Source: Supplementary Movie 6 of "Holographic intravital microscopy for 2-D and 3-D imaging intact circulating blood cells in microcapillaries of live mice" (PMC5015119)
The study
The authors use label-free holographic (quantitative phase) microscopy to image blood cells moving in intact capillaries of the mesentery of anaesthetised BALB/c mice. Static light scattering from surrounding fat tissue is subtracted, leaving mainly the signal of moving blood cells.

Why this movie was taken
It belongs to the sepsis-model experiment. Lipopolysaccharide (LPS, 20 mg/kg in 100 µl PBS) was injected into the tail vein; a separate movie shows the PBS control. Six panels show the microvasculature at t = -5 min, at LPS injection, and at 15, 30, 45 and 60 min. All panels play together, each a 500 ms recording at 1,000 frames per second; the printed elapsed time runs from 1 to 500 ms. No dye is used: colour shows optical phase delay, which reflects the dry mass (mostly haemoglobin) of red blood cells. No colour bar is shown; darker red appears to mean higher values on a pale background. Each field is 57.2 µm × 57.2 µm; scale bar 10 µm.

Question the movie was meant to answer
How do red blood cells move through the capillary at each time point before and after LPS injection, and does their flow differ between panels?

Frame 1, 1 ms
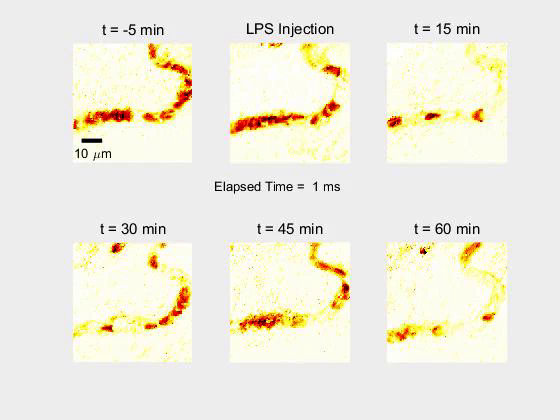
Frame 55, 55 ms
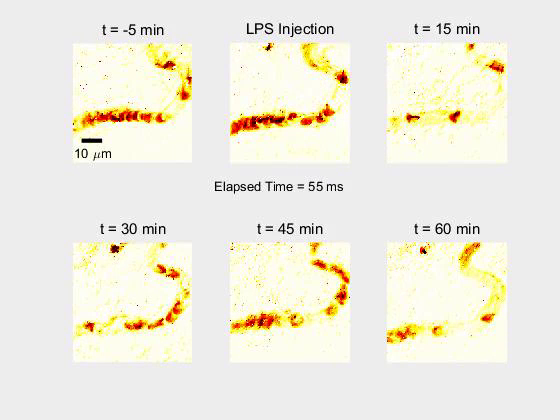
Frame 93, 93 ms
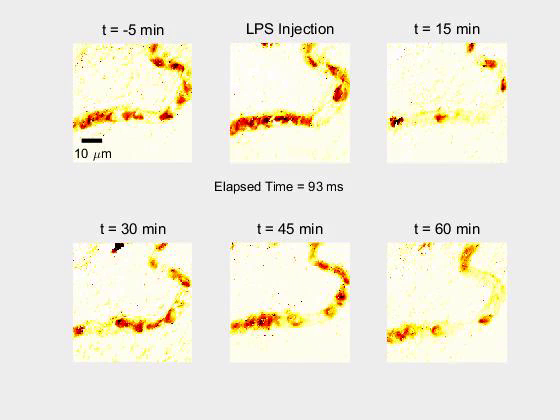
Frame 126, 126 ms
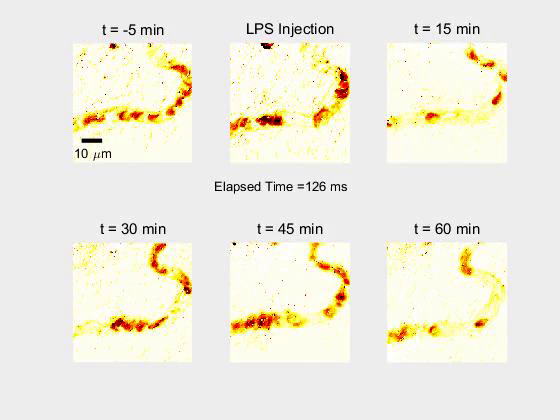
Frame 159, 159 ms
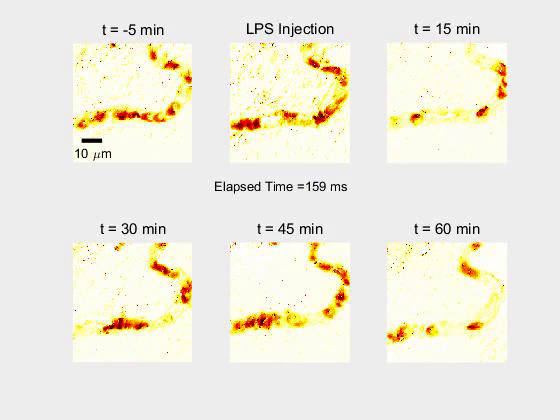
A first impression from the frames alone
A probable leukocyte goes from leading a red cell train in the narrow segment to being passed alongside in the wider one. Seen: the pale cell waits in the inlet, goes round the bend during the first burst with red cells packed against its rear, shortens into a broad oval in the straight segment (about 414-476), and is partly overlapped by a red cell at 500. In the second burst it advances about 3 µm while red cells behind it cover about 9 µm, a larger difference than the segment-to-segment slowing before LPS. Established: red cells queue behind leukocytes in narrow capillaries and can push them toward the wall where vessels widen. Inference: the frames may catch the change from plug-like transport to a slow, near-wall position, the step before rolling, without dye. The rounding takes tens of milliseconds, fast for a strongly deformed leukocyte, so it may be a brief elastic recovery or only a change of orientation.

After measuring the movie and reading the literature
Pale cell squeezed, then overtaken by red cells
In one recording an hour after endotoxin, a large, smooth, pale cell, probably a white blood cell, leads red cells round a mouse capillary bend, narrows and then widens again, and a red cell begins to pass alongside it in the last 10 milliseconds; why it falls behind is untested.

What cannot be tested comes first: no label, no raw phase, no plasma speed and no record past 500 ms. What follows is 1 cell and 1 unfinished event in 1 of 6 panels.

The event is real. In the 60-min panel a long, smooth, pale cell rounds the bend ahead of dark red cells, shortens in the straight segment and has a red cell over one flank at frame 500. It covers about 43 µm² against 18 µm² for an isolated red cell, with lower peak and about twice the integrated signal. A leukocyte is the best reading; two overlapped red cells remain possible, because twice the signal is what they would give, and the measure drifts by up to 25-30%.

Its shape changes with place: 2.8-3.5 µm wide at 30-34 µm along, 5.0-5.5 µm at 38-42 µm. A waist near this place appears in 4 of 5 other panels, but not at 15 min. Squeezing and recovery is therefore likelier than a turn, though the waist at 60 min is not measured independently of the cell.

In the second burst (frames 476-500) the pale front moves 5.3 µm while red cells behind move 10.6-12 µm and the leading red front about 15 µm. Some slowing belongs to the vessel: median straight-to-bend speed ratios are 0.60-0.76 before LPS and at injection. The pale cell's 0.44-0.50 is below those medians, though within the lower quartile at injection. Red cells also lie two abreast here in the injection and 30-min panels.

Evidence against a purely passive account must be kept. The overtaking red cell is faster at the same place. The cell ahead moves about as fast as the pale cell although its lumen looks wider, so mild braking is not excluded. Yet during creep the pale cell outran that cell (8.1 against 1.9 µm). Geometry is favoured at only about 55%.

A near-wall or pre-rolling state is not shown. The cell still spans nearly the whole lumen, its front shifts sideways by about 1 µm (two pixels), and the two signals roughly add, so the cells are partly stacked in depth. One event after LPS cannot be tied to LPS.

Four other movies gave no clear repeat on sparse viewing. The paper does not report the event; its figure compares 45 min. Red cells displacing leukocytes at widenings is a known theme. What remains new is one dye-free millisecond example inside a capillary. Raw phase mass, a Ly6G or CD45 label and a longer record would decide.

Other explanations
Causes: (a) drag, early adhesion or onset of rolling, about 15%: the second-burst ratio and the comparison with the cell ahead leave room for it. Against: forward motion never stops during creep, and it speeds up from about 0.2 to 0.28 mm/s while being passed, although red cells behind speed up too, so this is weak. (b) Mixed or undetermined, about 30%.
Sideways push by the red cell (compatible with any cause, about 50%): the lateral centroid of the leading part shifts from +0.77 to -0.26 µm between frames 470 and 500, away from the red cell. That is two pixels, at a changing place along the vessel, so centreline error is not excluded. A near-wall position is not shown: the cell still spans nearly the whole apparent lumen.
Identity: two overlapped red cells, about 23%: fits the integrated signal; against it, no seam and lower peak. Other cell or clump, about 5%.
Rounding: squeeze and recovery with position, about 70%; change of orientation or active shape change, about 30%: area is similar before and after, and the signal dip in the narrow place is unexplained.
Artefact: under 5% for the object, which travels over 40 µm. The dip may come from subtracting the per-pixel temporal minimum (inferred).

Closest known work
Nearest opened: PMC2740820 (passages). White cells marginate downstream of sudden expansions in microchannels; it cites Schmid-Schönbein 1980 (leukocyte-erythrocyte interaction in capillary and postcapillary vessels) and Sun 2003 (red cells initiate leukocyte rolling in expansions), neither of which was opened. Same: leukocyte, widening, red cells acting on it. Differs: in vitro, 12-100 µm channels. Left as new: one dye-free, 1,000 frames per second in vivo example in a vessel about 5-7 µm wide, with margination itself not shown.
PMC6008471 (opened in passages): leukocyte adhesion after capillary-to-venule expansions, with erythrocyte collisions; differs in measuring adhesion.
PMC5681636 (search abstract only): stiff red cells marginate depending on vessel geometry. PMC7763965 and PMC5871877 (search abstracts only): label-free leukocyte detection in nailfold capillaries.
PMC5015119: source paper, opened.

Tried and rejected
Speeds by cross-correlation are quantised in 0.48 µm steps; in the 45- and 60-min panels few windows qualified and medians were 0 to 0.5, so they are not used as controls. Red-front tracking by peak threshold failed at a hot pixel. A fixed anatomical waist is not established: absent at 15 min, narrower at 30-45 min. Absolute dry mass was not claimed. The injection-panel look-alike could not be followed as one cell. The first version of this report said that there was no sign of braking; the wider lumen around the cell ahead weakens that, so it was withdrawn and the braking rival raised from 7% to 15%.

